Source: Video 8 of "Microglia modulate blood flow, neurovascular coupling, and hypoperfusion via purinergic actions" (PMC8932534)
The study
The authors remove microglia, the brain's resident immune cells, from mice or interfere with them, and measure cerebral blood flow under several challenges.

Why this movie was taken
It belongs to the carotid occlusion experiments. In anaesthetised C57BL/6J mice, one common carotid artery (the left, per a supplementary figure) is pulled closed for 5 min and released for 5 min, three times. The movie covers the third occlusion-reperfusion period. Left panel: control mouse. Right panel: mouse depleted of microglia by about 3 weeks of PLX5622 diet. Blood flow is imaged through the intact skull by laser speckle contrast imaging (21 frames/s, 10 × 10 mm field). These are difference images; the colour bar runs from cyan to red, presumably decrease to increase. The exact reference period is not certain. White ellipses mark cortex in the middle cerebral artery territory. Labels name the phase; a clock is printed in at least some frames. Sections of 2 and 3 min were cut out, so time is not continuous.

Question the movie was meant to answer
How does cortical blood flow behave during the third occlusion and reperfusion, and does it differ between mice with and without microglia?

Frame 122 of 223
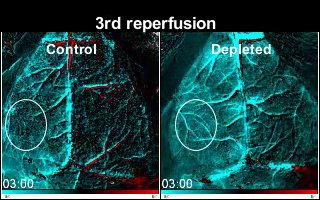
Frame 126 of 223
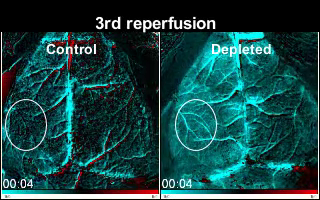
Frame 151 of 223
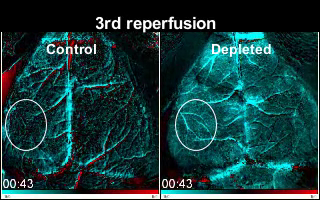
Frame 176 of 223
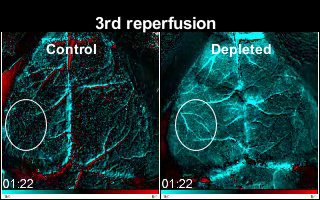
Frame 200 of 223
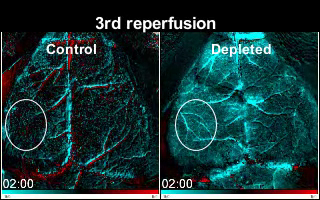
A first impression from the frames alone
Microglia-depleted cortex reperfuses only partly and then settles below its pre-closure state, although tissue outside the skull regains its flow. Seen in frames: after release the occluded side gains flow until about 28 s, then stops. Frontal cortex, territory vessels and tissue between vessels stay reduced to 02:00, and the territory slips back slightly. Tissue beside the skull returns to its 00:00 level. The control's territory becomes level with its opposite side. Inference: the carotid is delivering blood, so the one-sided part of the remaining deficit suggests cerebral resistance that stays high or dilation that is not maintained without microglia. The bilateral part could be systemic. There is one mouse per condition.

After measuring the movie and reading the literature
Brain flow recovers only partly without microglia
In the one microglia-depleted mouse shown, reopening the carotid for the third time restored only about half of the flow just lost on that side, but most of the final deficit was there before this closure and much of the new loss is shared by both sides of the brain, as the paper itself reports for its groups.

What cannot be tested comes first: no arterial pressure or vessel calibre exists for this mouse, and the paper gives no genotype-by-side comparison. Any cause below is inference, and the movie counts one depleted and one control mouse with one release each.

In the depleted mouse, recovery after the third release is incomplete in 3 of 3 occluded-side regions. They regain 45-51% of the flow lost during that closure, whereas the control territory regains all of it. The territory runs -0.27, -0.42, -0.32 and ends at -0.35, on a scale where -1 is full cyan. Registration and clipping do not explain this. The contrast with tissue beside the skull is weaker than described: 2 of 5 left-edge boxes return to their starting level and 3 end slightly short, at about 80% recovery. Blood is clearly arriving, but a slightly incomplete release is not excluded.

The proposed one-sided failure needs trimming. About three quarters of the final deficit, and most of the side difference, already exist in the first frame of this closure. Methods put the baseline at session start, and Fig. 7c's depleted second-reperfusion image looks like that frame. So it is mostly residue of earlier cycles. The opposite cortex also ends lower in 3 of 3 regions, and its fall begins before release. Once that shared fall is subtracted, the side difference recovers 76-80%.

One result goes the other way. After a peak at about 36 s the side difference widens again by 0.052, against 24-frame changes of +0.005 to +0.016 elsewhere in the same animal, and frontal and posterior cortex move in the same direction. This is a real but small event, about 4 PU, in one mouse.

The paper reports the main finding. Fig. 7d reads about 79% versus 89% on the occluded side and 84% versus 93% opposite, depleted versus control, and the text cites this video for both hemispheres. The group gap differs between sides by only about 1 point. My rough error on that is about 4 points, so the group neither supports nor excludes a modest one-sided excess. P2Y12R loss or blockade gives a similar pattern; clodronate does not significantly.

A pressure or session-drift contribution remains open. Nearest other work links depletion to altered capillary calibre and vasodilation (PMC8421455) and NO-synthase loss to poor two-sided adaptation after carotid occlusion (PMC10815552).

Verdict: a real observation, already the paper's own result. What is added is a time course and a small slip-back in one animal.

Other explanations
1) Falling pressure or anaesthetic/session drift as main cause of the shared part: about 35%, not exclusive. For: shared fall starts during the closure; the example trace in Fig. S4b declines on both sides; searches found no pressure record for the occlusions, and blood gases come from hypercapnia experiments under another anaesthetic. Against: flat right extracranial box and 79-104% left extracranial recovery, though low-flow tissue shows small absolute changes; consistent group difference.
2) One-sided local resistance, unmaintained dilation or no-reflow as main cause: about 15%. For: 0.03-0.04 excess and slip-back. Against: side difference recovers 76-80%; group gaps nearly equal on both sides.
3) Incomplete carotid release: about 10-15%. For: late upturn; 3 of 5 extracranial boxes fall short. Against: 2 of 5 recover fully.
4) Display artefact for the whole effect: under 10%. Absolute PU differences exaggerate high-flow pixels and can inflate side differences. Against: stable registration, tissue between vessels also reduced.

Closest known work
Nearest: PMC8932534 (source, opened): same experiment and group result. Left as new: the within-reperfusion time course, extracranial comparison and slip-back, in one mouse. PMC8421455 (passages opened): PLX3397 depletion raises capillary diameter about 15% and resting flow about 20% by laser speckle and impairs vasodilative responses; no carotid occlusion. PMC10815552 (passages opened): speckle imaging of unilateral carotid occlusion with arterial pressure; NO-synthase double knockouts stay low on both sides; microglia untouched and the passages read follow occlusion, not release. PMC5444553 (abstract only): PLX3397 depletion worsens focal ischaemia-reperfusion injury.

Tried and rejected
Mirror region moved +/-3 px sideways and +/-4 px vertically: trace changed by about 0.02 or less. Misregistration, clipping and frozen tail rejected. Slower brain reperfusion dropped: extracranial tissue is equally late. My first statement that extracranial tissue fully recovers came from one box; four more left boxes narrowed it to 2 of 5. Slip-back as plateau noise: not supported in the depleted mouse (+0.005 to +0.016 versus -0.052), although control changes reach +0.079 while it is recovering. V2: no occlusion. Literature searches found nothing closer.

